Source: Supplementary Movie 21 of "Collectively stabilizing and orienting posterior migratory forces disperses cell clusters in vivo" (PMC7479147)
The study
The authors use two-photon imaging of living Drosophila embryos to study how primordial germ cells (PGCs), which start as a tight cluster inside the embryo surrounded by endoderm, behave around the time the endoderm loosens (its epithelial-to-mesenchymal transition). They compare wild-type PGCs with PGCs lacking Tre1, a G protein coupled receptor.

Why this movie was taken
It is one of the mixed-cluster experiments. Wild-type PGCs were transplanted into a tre1 mutant host embryo, so cells of both genotypes share a cluster; this movie is of a group of transplanted cells (3 or more touching each other). Transplanted PGCs carry lifeact-tdTomato (F-actin; apparently magenta) and host PGCs carry the Moesin actin-binding domain fused to GFP (F-actin; apparently green). There is one panel, 21 frames, with a printed clock from 0 to 40 min, so about 2 min per frame. It is probably a maximum intensity projection, but this is not stated for the movie. No scale bar is visible in the frames seen.

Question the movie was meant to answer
How do a group of wild-type PGCs and the surrounding tre1 mutant PGCs move and position themselves relative to each other over time?

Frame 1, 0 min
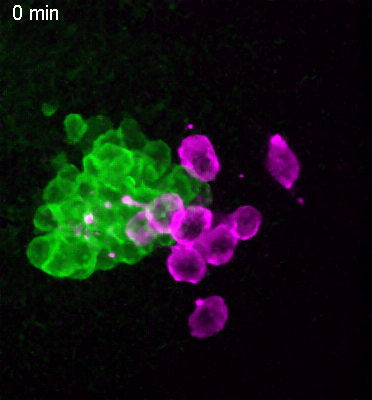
Drosophila PGCs are carried into the embryo during gastrulation and sit as a compact cluster inside the endodermal pocket, the future midgut. Other work shows that Tre1 signalling helps them polarise, reduce their adhesion to one another and move outward, crossing the endoderm as it loosens; without Tre1 most stay inside. This mixed cluster asks whether wild-type PGCs keep their own behaviour among tre1 mutant neighbours, or are held back by them.

The mutant host PGCs are still a cohesive mass, with Moesin-GFP outlining the cortical actin of dozens of closely packed, mostly rounded cells. The wild-type PGCs already occupy one side: about six form a connected group, with two overlapping the host cells and the rest extending outward. Another touches the host margin, and two lie apart. In a projection, overlap does not prove contact. Most grouped cells are round with continuous cortical lifeact, but one outlying cell is elongated with actin concentrated at one end, suggesting polarity. One grouped cell has a thin, knobbed process over the host mass, perhaps a retraction tail or a protrusion. Isolated lifeact spots there may be cell fragments. The unlabelled endoderm is invisible, so its stage, and whether the outliers have crossed it, cannot be judged, nor can one frame show migration.

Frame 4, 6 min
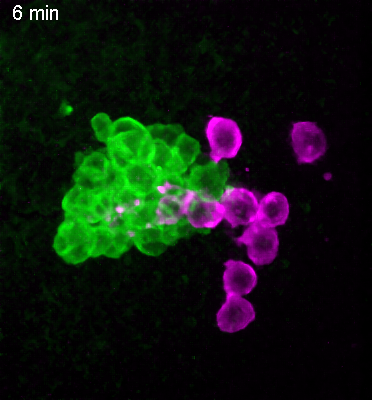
The wild-type PGCs are loosening from one another and moving outward, while the mutant host PGCs stay packed together. Both genotypes shift across the field together, so tissue movement or drift accounts for much of the displacement, but several wild-type cells also advance relative to the host mass. One leaves the group and ends up touching, or overlapping, a formerly separate cell. Its old neighbour also loses contact with it but remains attached to an outer partner. The cells behind string into a chain, with one emerging from over the host margin and the innermost still overlapping the mutants.

The two separating cells trail lifeact-rich points back toward the cluster, and the cell near the upper host margin forms a similar neck. These are probably retraction tails: in PGCs, Tre1 signalling is known to polarise adhesion and RhoA toward the rear. Traction on remaining contacts could also draw them out. The distant elongated cell rounds up and its bright actin end is lost, so the polarity suggested earlier was not stable.

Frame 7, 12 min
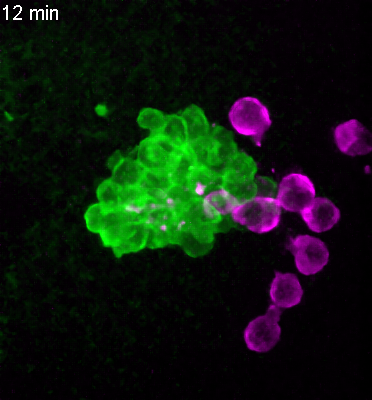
The wild-type PGCs keep dispersing as individuals, while the tre1 mutant host cells rearrange into a more lobed outline but stay one mass. The whole field still drifts, yet wild-type cells fan away from the host in different directions. The cell at the upper host margin breaks its narrow contact and keeps a pointed, lifeact-rich tail afterward. The lower cells also become separate, except that the outermost one ends with a knobbed neck reaching or overlapping its neighbour. Tails that persist without visible contact favour a cell-intrinsic rear over simple stretching, though unlabelled endoderm could still be holding them.

Four wild-type cells remain in a chain. The second elongates between its partners, joined by narrow, lifeact-rich contacts, while the innermost still overlaps the host. Residual adhesion is probably putting this chain under tension. A dim host cell lies beside it, but nothing shows wild-type cells leading mutants out.

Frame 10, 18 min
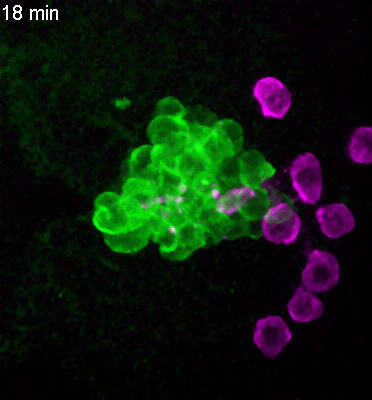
The wild-type chain comes apart, so residual adhesion is no longer holding its cells in a line. The second cell parts from the innermost, with host cells now visible between them, and its narrow bridge to the third is then lost. The third and fourth also separate. The second cell rounds up after release, supporting the idea that its contacts were stretching it, but the third elongates while losing its contacts, so its shape probably reflects its own motility or unseen endoderm.

The upper cell's tail shortens into a blunt end as the cell moves further off, as expected of a contracting rear. The outermost lower cell likewise draws in its neck, while its two former neighbours close up again, so separation is not one-way.

The innermost wild-type cell elongates but keeps its place over the mutant mass, so dispersal is not uniform. The dim mutant cell now overlaps the second wild-type cell, and a marginal mutant forms a pointed corner, yet no mutant clearly detaches.

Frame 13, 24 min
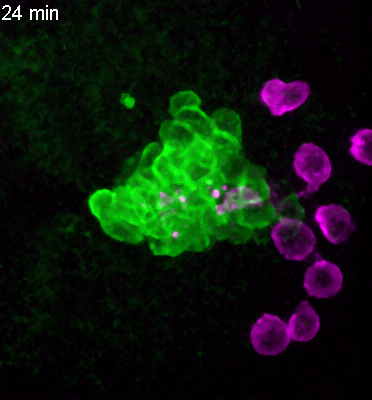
The wild-type PGCs now move as separate cells that still make and break contacts, while the tre1 mutant PGCs change neighbours and shape but remain one mass. The cell that elongated as the chain broke briefly touches its outer neighbour again near 20 min. When they part, the neighbour keeps a short knob aimed back at it, so traction on a contact may draw out such points. The elongated cell then rounds up and shifts slightly along the host margin, hardly outward, trailing a thin, knobbed tail that supports a retracting rear. The middle cell of the lower group leaves one neighbour, tapering toward it, and presses against the outermost cell by 20 min; this new contact still holds at 24 min.

The second chain cell moves off the host margin, and the dim mutant overlaps it less and now sits at or just beyond the margin. That mutant may be loosening, though its depth is unknown. The other mutant's pointed corner was transient.

The innermost wild-type cell stays put and becomes ragged, perhaps squeezed by mutants or deteriorating. The upper cell abruptly turns two-lobed while covering about the same area, which makes a large protrusion more likely than an overlapping second cell; division remains possible.

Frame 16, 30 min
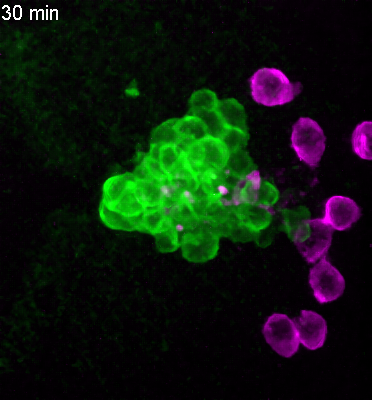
The wild-type PGCs remain mobile, but more of them now re-adhere. The second chain cell joins its outer and lower neighbours through narrow, lifeact-rich bridges and becomes angular, as if pulled between them; its outer contact and the lowest pair both persist.

Two cells above change in different ways. The tailed cell slides more than half a cell diameter along the host margin, not outward, and closes on the upper cell. Its knobbed tail shortens behind it, leaving faint lifeact specks that may be shed fragments. In the two-lobed cell, the lobe facing away from the host shrinks to a small bud as the inner lobe fills. Its total area stays similar and its lifeact-poor centre, probably nucleus and deep cytoplasm, ends in the inner lobe. This argues against division and favours one cell pulling back a large, bleb-like protrusion, so it gives no evidence of passage out through an endodermal gap.

The mutant cluster stays cohesive despite bulging marginal cells, but the dim mutant is now separated from it by a visible gap and still overlaps the second wild-type cell. It may have loosened itself or been pulled. The innermost wild-type cell stays ragged and makes no clean exit.

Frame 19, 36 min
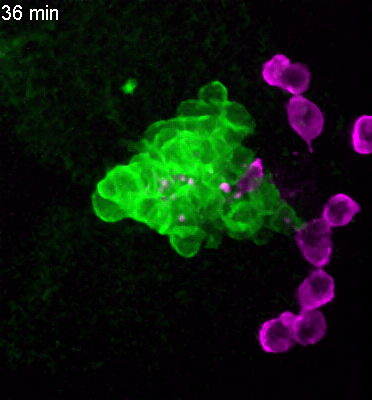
The wild-type PGCs are still changing shape and re-adhering outside the host cluster, while the mutants again form one mass. The lower wild-type cell joins the lowest pair, so five cells again form a string. Its narrow contact with the second chain cell opens briefly, then re-forms. The outermost cell of this string points away from its partner, consistent with motility continuing despite adhesion.

The upper cell's small bud swells again as its other lobe shrinks, and its lifeact-poor centre moves back into the outer lobe. With little change in total area, one cell is probably shuttling its contents between lobes, which makes an overlapping second cell unlikely. The cell below, still sliding along the host margin, comes to touch it; its rear blunts, then shows a thin, knobbed tail again, pointing back along its path.

The gap beside the dim mutant closes, so its apparent detachment was temporary; it now tapers toward the second wild-type cell, perhaps held or pulled there. A marginal mutant also parts and rejoins in this study's tre1 cluster without wild-type cells (Supplementary Movie 1), so pulling need not have caused the gap. The innermost wild-type cell becomes a clear wedge with lifeact concentrated at its outer tip, making deterioration less likely, but it remains over the host margin.

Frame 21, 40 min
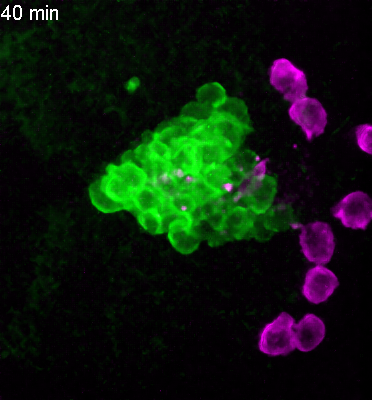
The wild-type PGCs end the movie still separating, while the tre1 mutants remain clustered. The string of five breaks up: the outermost cell detaches first and moves outward, then forms a lifeact-rich point aimed back at the cluster, as expected of a retracting rear. The lower cell then parts from the lowest pair but keeps its inner neighbour. That neighbour's knobbed tail still reaches the dim mutant, whose outline blunts, so this contact may have been stretching the mutant without extracting it.

The upper cell's lobes merge into one body before it narrows into a neck against its neighbour, which favours one shape-changing cell over two overlapping ones. The neighbour's thin tail shortens into a broader cone. The innermost wild-type cell thins to a sliver as a mutant bulges beside it; compression is likely, but deterioration is possible again.

Eight wild-type cells lie outside, one remains, and no mutant clearly escapes. This is consistent with a cell-autonomous need for Tre1 in dispersal, though endodermal crossing remains unseen.

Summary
Drosophila PGCs begin as a tight cluster inside the endoderm. Other work shows that Tre1 lets cells in the cluster polarise radially and detach before crossing it (reviewed in PMC13273321). Here, at 0 min, about nine wild-type PGCs lie on one side of a cohesive tre1 mutant mass, and only two clearly overlap it. By 12 min the wild-type cells have fanned out, some as a chain under probable tension, others with lifeact-rich, tail-like necks pointing back at the cluster or a neighbour. Between 12 and 24 min the chain breaks and its second cell moves off the host margin. From 24 to 40 min wild-type cells repeatedly rejoin and separate, forming a string of five near 36 min that breaks by 40 min, while one cell slides along the host margin. The mutants change shape and neighbours throughout, showing an active cortex, but stay one mass. One dim mutant separates briefly around 30 min, then rejoins. A small host body that stays apart throughout is too small to be a whole PGC. Eight wild-type cells end outside, one cut by the image edge, and one remains as a sliver over the mutants.

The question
The movie answers this partly. Wild-type PGCs separate from the mutants and from one another, settling in a loose arc outside, while mutants stay clustered and do not clearly follow. The mean distance of seven fully visible wild-type cells from the host centre rises about 40% by 24 min and 8% more by 40 min. This is consistent with a cell-autonomous need for Tre1, and matches the study's separate clusters, where wild-type PGCs disperse and tre1 PGCs stay together (Supplementary Movie 1). However, most wild-type cells were already outside at 0 min, so initial exit, and any effect of where they were transplanted, is largely unseen. Only one cell clearly leaves the overlap, and one stays. Depth, endodermal crossing and transplants into a wild-type host are missing here.

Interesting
1. After 24 min the wild-type PGCs slow their outward spread, yet keep moving apart along the arc: their mean spacing still grows about 17%, and one cell slides sideways to a neighbour while others re-adhere. Unseen endoderm may confine them, or outward guidance may be weak. Strings of touching cells also occur in the wild-type cluster of Supplementary Movie 1, so transient adhesion may be normal. Confidence is moderate for the pattern and low for its cause. Labelling endoderm and E-cadherin while tracking cells in three dimensions would test this.

2. A knobbed tail shortens as its cell moves, leaving faint lifeact specks (24 to 30 min), and bright spots persist over the mutant mass from 0 min. The tails are probably contracting rears that shed fragments; wild-type PGC tails do detach in Supplementary Movie 3. The older spots could instead be transplantation debris. Confidence is moderate for tails and low to moderate for shedding here. A membrane label with a RhoA or myosin reporter, imaged faster, would help.

3. The dim mutant tapers toward a wild-type cell's tail without leaving for good, while the innermost wild-type cell edges only about half a cell diameter outward and is thinned. Adhesion between genotypes may transmit force or hinder exit. However, a marginal mutant also parts and rejoins in the tre1-only cluster of Supplementary Movie 1, so the brief gap needs no wild-type pull, and the innermost cell may be dying. Confidence is low. Laser-cutting the contact and using a caspase reporter would separate these possibilities.

